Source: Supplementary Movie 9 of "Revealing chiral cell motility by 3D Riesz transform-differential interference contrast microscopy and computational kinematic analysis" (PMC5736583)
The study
The authors develop a way to convert ordinary differential interference contrast (DIC) images into shadow-free intensity images (RT-DIC), plus computational tools to measure cell shape and movement. They apply these to neuronal growth cones and to the cellular slime mold Dictyostelium discoideum.

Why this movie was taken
It shows how single cells are outlined and followed. Unlabelled axenic AX2 Dictyostelium cells, washed from growth medium into phosphate buffer, sit on glass at low density (10^4 cells per cm2). Single panel, cropped from a stitched multi-field recording (10x lens; whole area 3.1 x 3.1 mm). Gray background: raw DIC. Gray ovals: cell particles segmented by watershed from smoothed RT-DIC images. Small coloured squares: tracked cell centroids, linked between frames using optical flow; seven colours are used, and no cell-type meaning is given for them. Images every 30 s, 7-8 h after starvation, played at 300x. The printed clock seems to advance 1 s per image, so it is not real time. Scale bar 200 µm.

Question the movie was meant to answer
Can individual cells be separated and followed over time, and how do they move across the glass?

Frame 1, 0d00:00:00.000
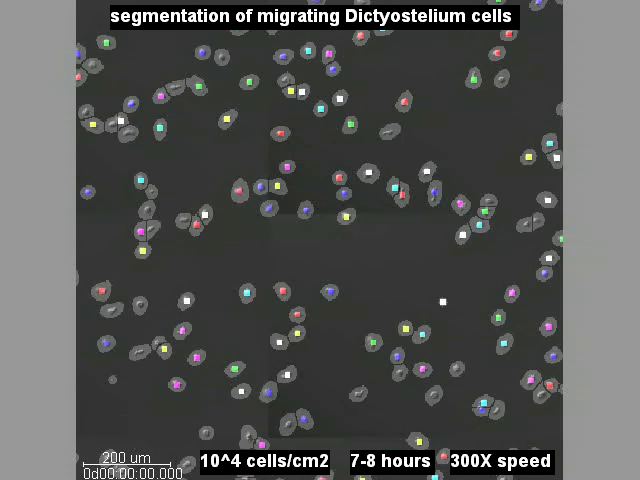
These are starved Dictyostelium amoebae, each a single motile cell crawling on glass. From other work, an amoeba advances by polymerising actin behind a pseudopod at its front, while myosin II contracts the cortex at the rear and adhesions let go. Removing nutrients switches on the developmental programme: over several hours cells make cAMP receptors, adenylyl cyclase and adhesion proteins, then relay cAMP pulses, elongate and stream together. That relay depends on neighbours lying close enough to sense each other's cAMP, so sparse plating probably delays or weakens it. The recording asks whether each amoeba can be outlined and followed, and how it travels.

At 7-8 h of starvation, when denser populations are often streaming, this population is still dispersed: most amoebae lie alone, with some pairs and short rows but no mound or converging stream. The small DIC relief inside many outlines is the cell body, roundish in some and elongated in others, which fits amoebae with differing polarity. The outlines span roughly 40-60 µm, far wider than a typical 10-20 µm amoeba, so abutting outlines show that cells are near each other but do not prove adhesion. Direction and speed cannot be read from one frame.

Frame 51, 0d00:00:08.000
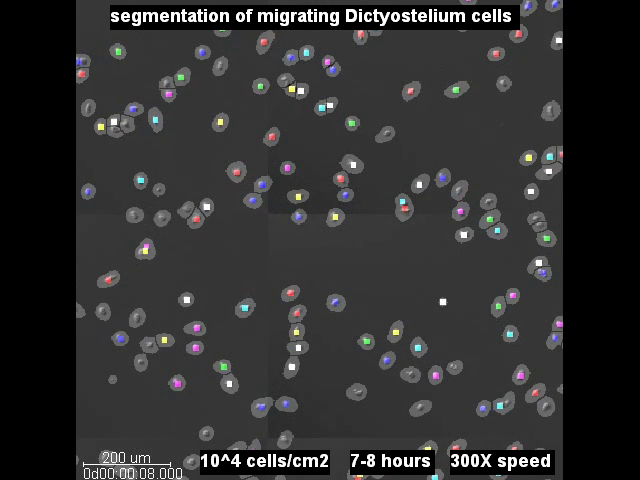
The amoebae are crawling individually in different directions, with no shared heading or converging stream. If each clock second is one image, about 4 min have passed. Many cells have moved roughly 20-50 µm, or 5-13 µm/min, within the range known for Dictyostelium, while others have scarcely shifted. That spread probably reflects differences in polarity and adhesion: crawlers sustain an actin-rich front, whereas stationary cells may extend pseudopods without net advance.

Contacts form and dissolve. Near the centre of the lower half, one amoeba moved about 45 µm sideways into line with its neighbours, leaving a row of five; elsewhere, a close pair separated. The row could be early head-to-tail attraction by cAMP, or chance, since several members barely moved and no joint advance followed.

Most isolated cells are followed convincingly, but in two places approaching cells now share an outline, a segmentation merger rather than cell fusion. The motionless marker without an outline should not count as a resting cell.

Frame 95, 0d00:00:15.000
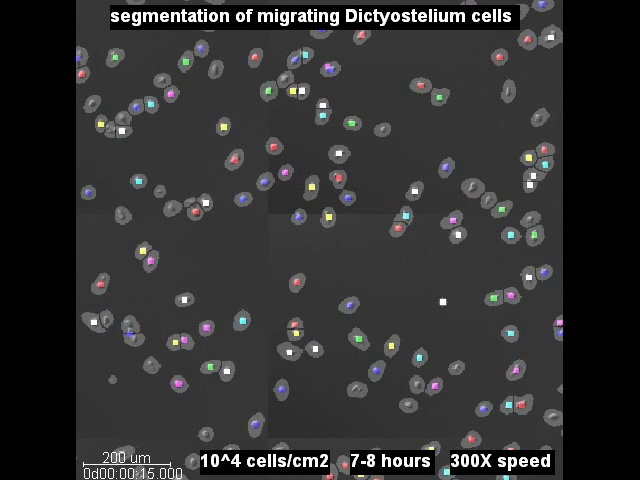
The amoebae are still crawling as individuals, and their contacts remain temporary. If each clock second is one image, this interval is about 3.5 min. The row of five has broken up: one member moved about 40 µm sideways, another moved about 35 µm up to its level, the top cell pulled away, and the second closed on the third. That weakens the cAMP-attraction reading, because a stable stream would keep its members in line and advancing together. Any adhesion among them was too weak to hold the row.

Elsewhere, two well-separated amoebae in the upper right roughly halved their spacing, while a neighbouring pair below the row moved apart in opposite directions. Such mixed headings fit pseudopod-driven wandering, though weak local signalling remains possible. Several cells barely moved, so the motility differences persist.

Both earlier shared outlines have separated into two cells, confirming that those cells had not fused. Another close pair now shares one outline, so identity is least certain during contact.

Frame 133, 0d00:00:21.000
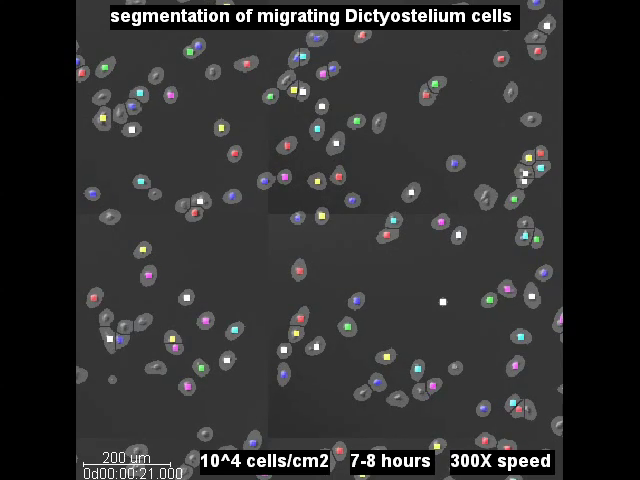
The amoebae keep crawling independently, and meeting a neighbour still does not bind most of them into a moving group. If each clock second is one image, about 3 min have passed. The two upper-right cells that had been approaching now touch and have partly swung around each other without advancing together, as expected if each keeps its own pseudopods and any adhesion is weak. Several pairs have separated, one because a single member crawled about 45 µm (near 15 µm/min) while its partner stayed put.

The small clusters at the right and lower left are the best hint of attraction. The right cluster has stayed compact as another cell came close, and the lower-left cells have gathered, though contact makes their identities uncertain. Local cAMP or adhesion could hold them, but so could chance encounters, as neither cluster is advancing as a stream.

The pair that shared an outline has separated again, so those cells had not fused; two others now share one.

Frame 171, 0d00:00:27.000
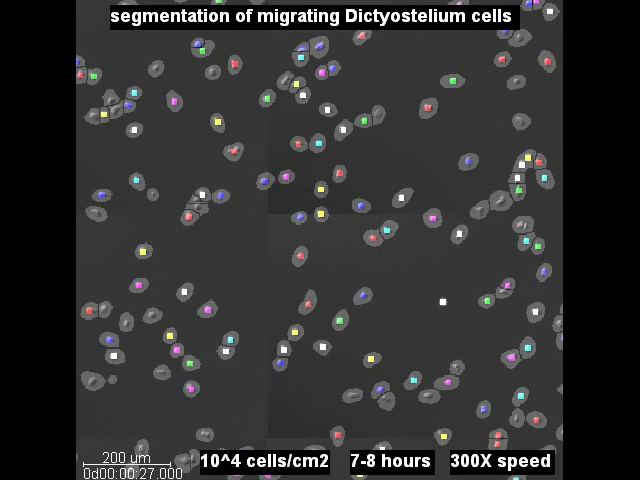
The amoebae still mostly wander and part, but the right cluster now gives the strongest hint of cohesion. If each clock second is one image, about 3 min have passed. Several of its cells have drawn into a curved file: two that sat inside the cluster shifted into line above a third that moved up to join them. Just below, two amoebae that had shared one outline have separated and now extend the file. This could be early cAMP-guided alignment or weak adhesion, but the file is not visibly advancing as a stream.

Elsewhere contacts failed to last. The lower-left group has loosened, weakening the idea that attraction held it, and the upper-right pair parted, one member crawling about 40 µm (near 13 µm/min) while the other left in another direction.

One elongated cell near the right side is now cut by a boundary; this is probably over-segmentation, since the line alone is not evidence of division.

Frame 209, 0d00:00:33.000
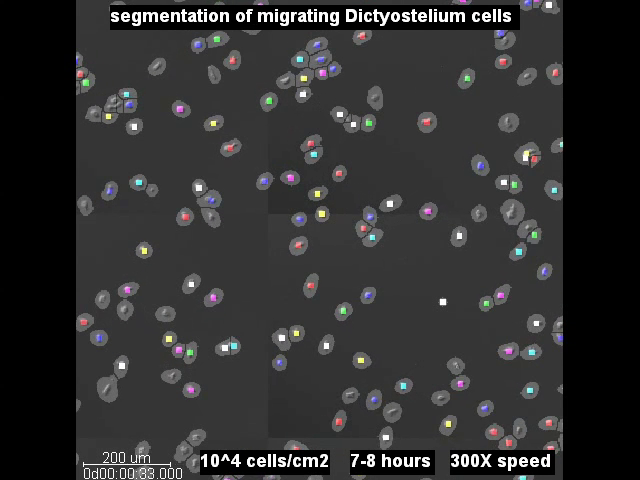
The amoebae are still wandering individually, and the curved file at the right did not become a stream. If each clock second is one image, about 3 min have passed. The file broke apart: three cells bunched into a tight knot at its upper end, two stayed paired below a new gap, and an outer member crawled away. That weakens last note's cAMP-alignment reading, since relayed signalling should draw followers in and keep the file continuous.

Small groups keep forming elsewhere. Near the centre, one cell moved about 30 µm to meet a pair whose members were swinging around each other, and above them three cells drew into a short row as a neighbour left. In the upper centre, two nearby groups closed into a compact cluster. Weak adhesion or short-range attraction may prolong these encounters, but chance meetings remain possible.

The boundary through the elongated cell has vanished, supporting over-segmentation rather than division. Below the broken file, two touching cells now probably share one outline.

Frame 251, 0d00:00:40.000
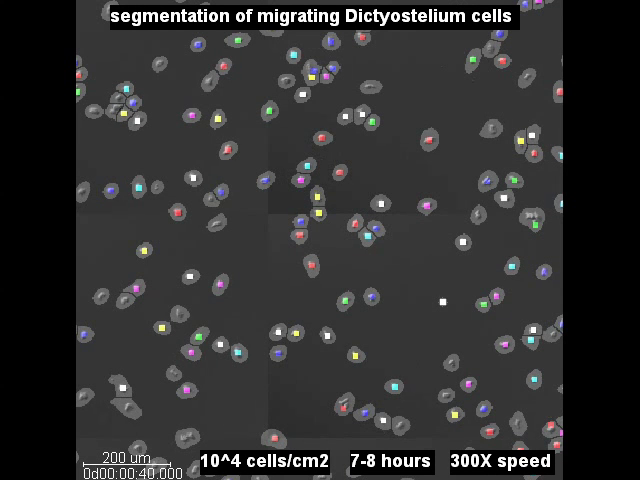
The amoebae are still exchanging partners rather than building a stream. If each clock second is one image, about 3.5 min have passed. The tight knot at the right has opened into three resolved cells, so it was not a growing aggregate. Near the centre, a touching pair parted in opposite directions, one member meeting a new neighbour. The upper-centre cluster shed two cells from its edge, while the upper-left one stayed compact and drew in another.

The best new hint of order is near the bottom, where cells moving in from different sides have formed a short row. One crawled about 40 µm (near 11 µm/min). Weak cAMP attraction could explain this, but the row is not advancing together.

Below the knot, an amoeba left its shared outline and crawled toward a row of three. Its marker probably came from a row member that merged with a neighbour's outline: a tracking swap, so that jump should not count as migration.

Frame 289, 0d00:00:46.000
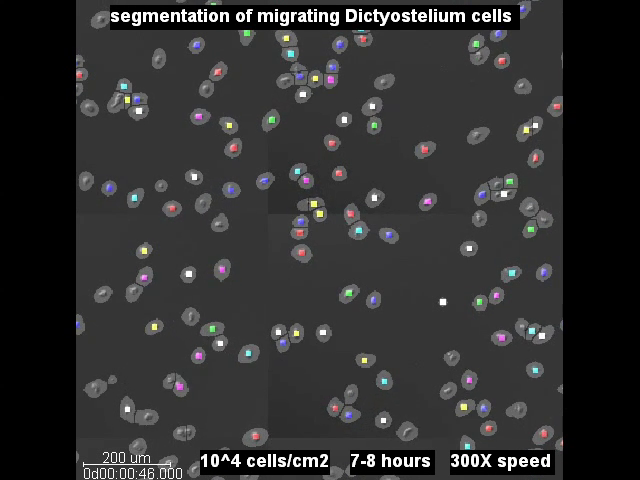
The amoebae continue to regroup without recruiting one another into a stream. If each clock second is one image, about 3 min have passed. The bottom row, last note's hint of order, has split: one inner cell crawled about 40 µm toward the end cell, its neighbour stayed put, and the far end moved away. An outline at that end now resolves into two cells, so part of the new trio was already there. This weakens the cAMP-attraction reading.

The former right-hand knot has separated into a pair and a single cell, and below it four cells now sit together, though one probably emerged from a shared outline. The upper-left cluster remains compact, so it is now the best candidate for weak adhesion or local signalling. At the lower left, one amoeba crawled about 50 µm (near 16 µm/min), showing that strong motility persists without coordinated direction.

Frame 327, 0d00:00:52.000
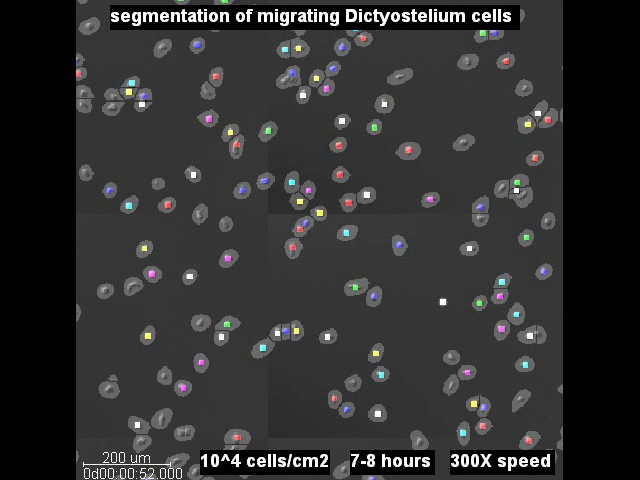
The amoebae are still changing partners rather than aggregating. If each clock second is one image, about 3 min have passed. The four-cell group at the right lost its outer member, which crawled about 30 µm to meet a single cell below it, while another amoeba pressed in from the other side. Nearer the top, one cell travelled about 35 µm (near 12 µm/min) to turn a pair into a trio, and near the centre a pair split, one member joining a new neighbour. Some of these approaches could reflect short-range attraction, but departures roughly balance arrivals.

The upper-left cluster, last note's best candidate for cohesion, has opened: two cells now sit apart from the rest, weakening the case for adhesion.

In the lower-centre trio, one cell squeezed between the other two to form a row, without joint advance.

At the lower right, one cell crawled out of a trio while markers passed between its members, so those marker jumps are not migration.

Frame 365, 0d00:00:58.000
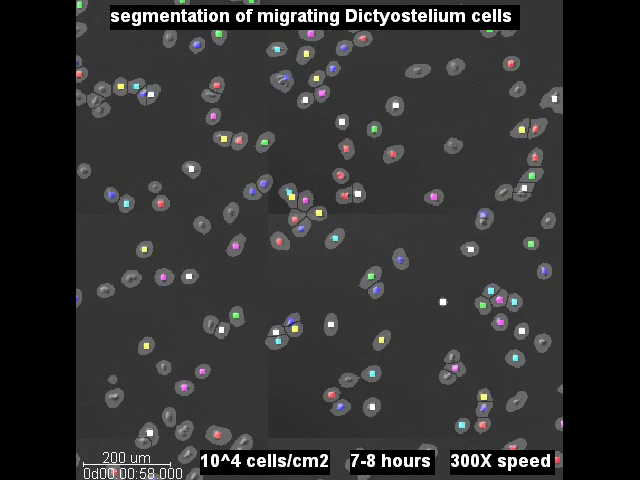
The amoebae have drawn into tighter local groups: over this interval (about 3 min if each clock second is one image) about 19 close pairs formed across the field while about 10 were lost, so arrivals outweigh departures. At the right, two cells closed on their neighbours from opposite sides, crawling about 34 and 28 µm (near 11 and 9 µm/min), and a loose array became a compact four-cell knot with a fifth cell just below. In the lower centre, an approaching amoeba moved about 35 µm and the row folded into a cluster; near the centre, two neighbouring groups met.

Converging headings fit short-range cAMP attraction better than most earlier encounters did, with weak adhesion perhaps holding cells afterwards. Still, no group advances together, and earlier knots dissolved within minutes, so chance contact remains possible. Not every cell is drawn in: one left the edge of the central group (about 35 µm), and at the lower left a cell parted from its partner as another arrived.

The upper-left cells have spread into a winding chain. In the central group, two markers now share one outline, so identities there are uncertain.

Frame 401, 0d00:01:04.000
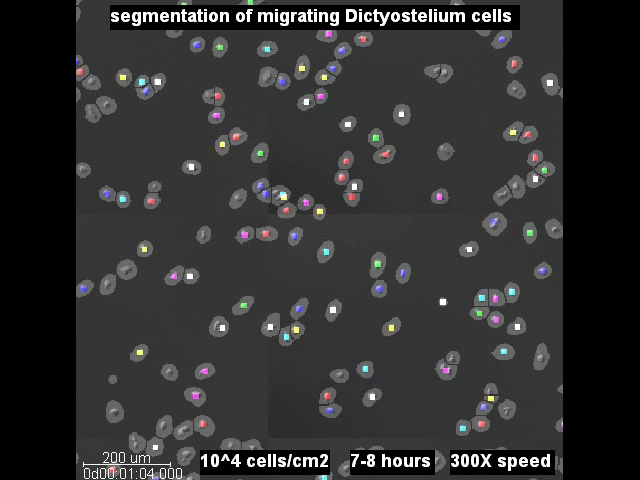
The amoebae keep pairing up, and the right-hand knot is now a better candidate for cohesion because it lasted the whole interval (about 3 min if each clock second is one image). Its four cells shifted around one another while the fifth stayed close beneath, and another cell crawled about 30 µm toward them. Weak adhesion or local cAMP could hold such a group, although it is not advancing together.

Elsewhere cells met from opposite sides: two in the upper right and two below the central group each covered roughly 30-40 µm (about 9-12 µm/min) before touching. In the upper centre, four cells drew into a short file. Such mutual approach fits short-range attraction but also chance.

The lower-centre cluster opened as one cell moved about 35 µm outward, and the upper-left chain broke, so cohesion is not general. At the lower left, two touching cells now share an outline, which does not show fusion.

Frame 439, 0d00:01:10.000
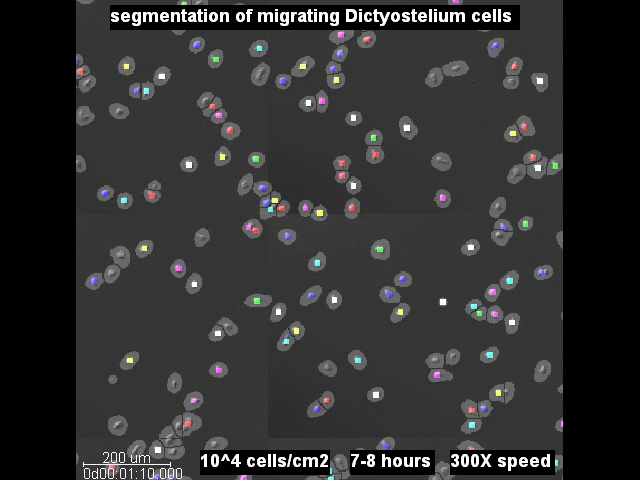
The amoebae are still gathering and dispersing locally, and the right-hand knot has loosened over this interval (about 3 min if each clock second is one image). Its upper cells went opposite ways, one pressing down about 25-30 µm beside a neighbour and the other moving up, while the lower cells stayed close. That weakens the case for firm cohesion, though weak adhesion could still slow departures.

The central group has instead tightened, and at the lower left four cells converged from different sides, one crawling about 35 µm. Right of centre, an amoeba moved about 40 µm (near 13 µm/min) to join a pair as another cell left. Short-range cAMP attraction could produce such convergence, but below the central group two cells crawled off, each about 35-40 µm, leaving only a pair, and no group advances together.

Two enlarged outlines at the right each resolved into two cells. In both places two separate cells had earlier crawled into contact before their outlines merged, so these are touching neighbours coming apart again rather than dividing cells.

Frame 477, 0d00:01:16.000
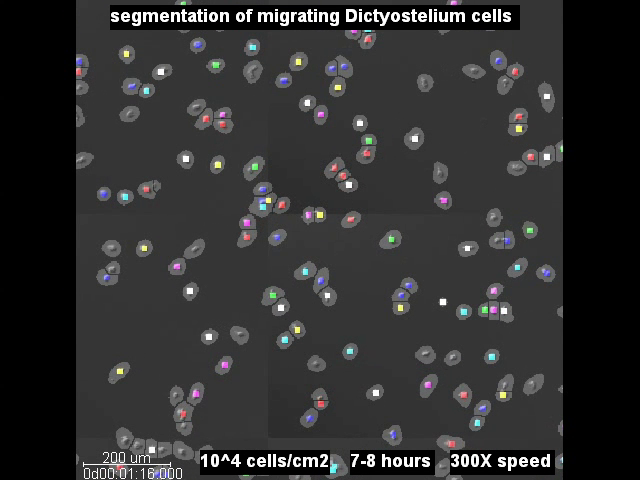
The amoebae are forming more short files and clusters, but members still come and go. Lower left, cells that had converged have split into a row of about five and a separate four-cell group above it; one amoeba crawled about 30 µm to join the row's outer end. Below the central group, two cells moved toward each other by roughly 35-40 µm (about 11-14 µm/min if the interval is 3 min), making a three-cell file. This could reflect early cAMP-guided attraction plus weak adhesion, though neither line advances as a stream.

The right-hand knot exchanged members: one cell crawled off as another moved in about 30 µm, so it persists by turnover rather than firm binding. Toward the upper right, a pair parted in opposite directions, and two lower-right trios opened.

One amoeba left the central group and now shares its neighbour's outline after they touched, a merged outline rather than fusion; below, a shared outline resolved into two cells.

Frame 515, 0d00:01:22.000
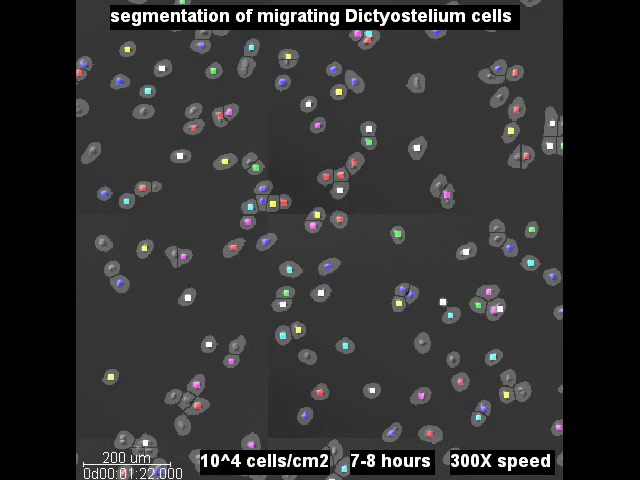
The amoebae are still trading partners: new contacts form while last note's files open, so no stream is developing. In the upper centre, one cell left its partner and crawled about 35 µm (near 12 µm/min if the interval is 3 min) to join a neighbouring trio, while another took its place. Two isolated pairs also closed up, one right of the upper centre and one left of the lower centre. Short-range attraction could contribute, but in the file below the central group two members departed in different directions, each about 35-40 µm.

At the right edge, an elongated amoeba steadily covered about 60 µm along its long axis (near 20 µm/min, among the fastest here), probably reflecting a persistent actin-rich front and stable polarity.

The central group stays compact, though one cell crawled off its lower end and its shared outline has resolved into separate cells. The left-hand pair briefly merged into one outline, so its marker may have swapped. In the right-hand knot, two markers now share an outline.

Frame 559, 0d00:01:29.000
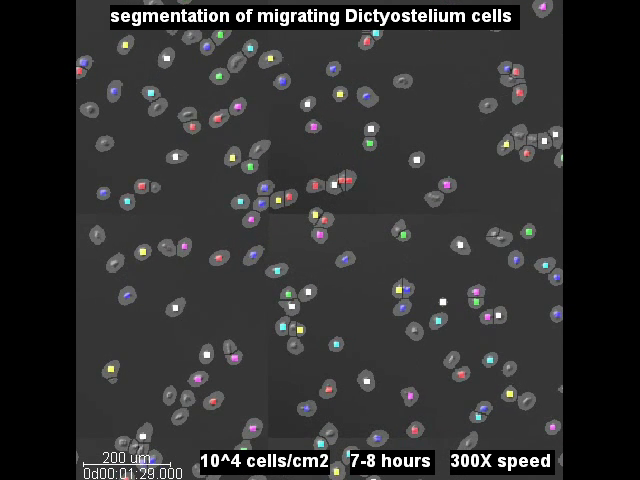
The amoebae again gather in some places and scatter in others, so contacts still do not add up to a stream. Over about 3.5 min (if each clock second is one image), cells at the upper right edge drew together from both sides into a row of about five, while one neighbour crawled roughly 35 µm away to join the trio above. In the middle of the field, several pairs gained a cell that had travelled about 30-40 µm (near 9-11 µm/min). Short-range cAMP attraction could explain these approaches, but the row is not advancing together.

Losses are as clear: the lower-left four-cell group opened into separate cells, the lower-right trio parted, and two neighbours below the central group crawled in opposite directions. The right-hand knot split into two pairs, its shared outline resolving into touching cells.

Right of centre, two amoebae that had come into contact, one crawling down onto the other, shared one outline for about two minutes and are now being resolved again, so they neither fused nor divided. A lone elongated cell nearby has also gained a second outline although no neighbour approached and no second cell body is clear. Over-segmentation is likelier, but division cannot be excluded.

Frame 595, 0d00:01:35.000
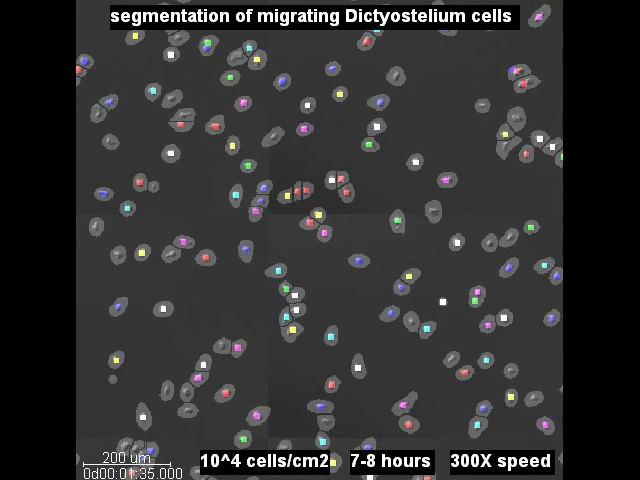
The amoebae again draw together in some places and scatter in others. Over about 3 min (if each clock second is one image), the two trios below the central group closed up into one compact file, its outer cell crawling about 30 µm inward (near 10 µm/min). Two of the lowest cells now probably share an outline. In the lower centre, another cell moved about 30 µm to cap a short file, and in the upper left two cells met from opposite sides. Short-range cAMP attraction could contribute, but neither file advances together. The row at the upper right edge broke open, and a nearby pair parted, one cell travelling about 35-40 µm, which weakens the idea that adhesion held them.

The doubled outlines right of centre had different causes. The two cells that had met and shared an outline crawled apart as ordinary neighbours, to about 40 µm. The lone elongated cell is back in a single outline, and its marker jumped from the rear fragment onto the cell body; that supports over-segmentation rather than division, and the jump is not migration.

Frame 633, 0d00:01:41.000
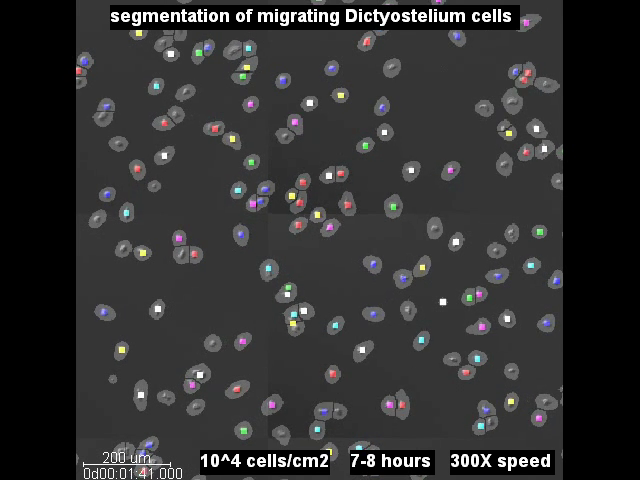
The amoebae are again forming contacts and losing them, and the compact file has not become a stream. Over about 3 min (if each clock second is one image), its top cell edged roughly 20-25 µm away, while two members now share an outline. In the central group above, one cell crawled about 30 µm from its partners and the row of three folded into a loose cluster. Firm adhesion should have kept such cells together.

In the upper centre, two separated amoebae approached from opposite sides, each by about 25-30 µm, and a trio drew together at the left. Short-range cAMP attraction could contribute, but in the upper right the outer cells of a stacked trio left in opposite directions, each about 35 µm.

A lone cell in the lower centre advanced about 40 µm (near 14 µm/min) as its outline tilted toward its heading, probably reflecting a repolarised, actin-rich front. A new outline in a lower-right pair could be a hidden neighbour or over-segmentation.

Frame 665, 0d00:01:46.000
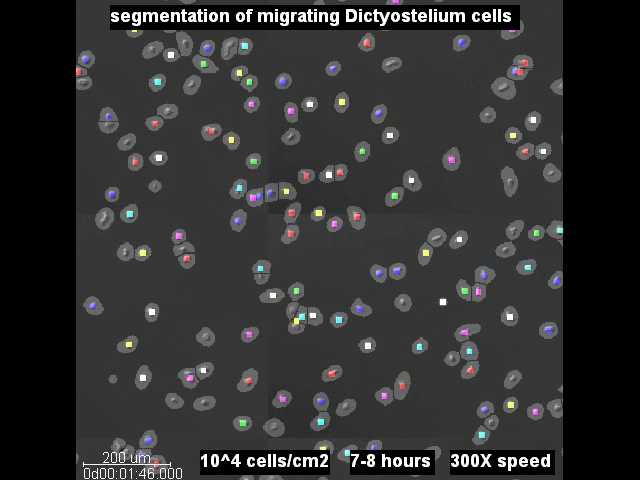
The amoebae again swap partners, and one exchange shows both halves of it. Over about 2.5 min (if each clock second is one image), a cell right of centre left its neighbour and crawled about 30 µm (near 13 µm/min) to another cell, while the abandoned neighbour closed on a cell approaching from the other side. In the central group, a cell left its partner to extend the file on its left. Short-range cAMP attraction may bias such moves, but neither the new contacts nor the file advances together.

Losses continue: the shared outline below the centre resolved into two cells heading opposite ways. At the bottom, an elongated cell pulled about 40-45 µm from its partner along its long axis, fitting a stable actin-rich front.

The extra outline in the lower-right pair now holds its own cell body as the group opens, favouring a hidden neighbour over over-segmentation. A lone cell below the centre is newly cut by a boundary with no visible newcomer, so over-segmentation is likely there.

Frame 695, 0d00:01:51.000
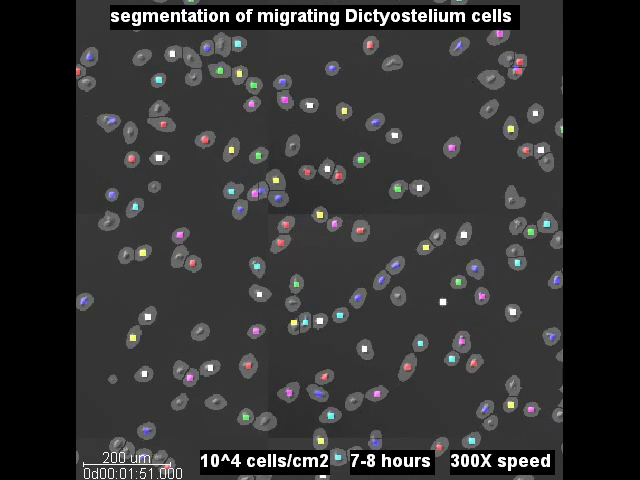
The amoebae have drawn into the longest curved alignment for some time, running from the middle of the field toward the upper right, but it is not yet a stream. Over about 2.5 min (if each clock second is one image), a pair within it swung into line while a neighbour crawled about 25 µm into the gap. Several members elongated along the arc, as early cAMP-guided polarity might produce, yet gaps remain and the pair's members shifted in opposite directions.

Elsewhere the central file folded as two end cells swung around each other, one covering about 35 µm (near 14 µm/min). Toward the right edge, cells converged into a row of three, but a nearby trio opened. An elongated lower cell left its partner, moving about 45 µm.

The boundary through the lone cell vanished, supporting over-segmentation. At the lower right, two approaching cells now probably share an outline, and one marker jumped to an unmarked neighbour, which is not migration.

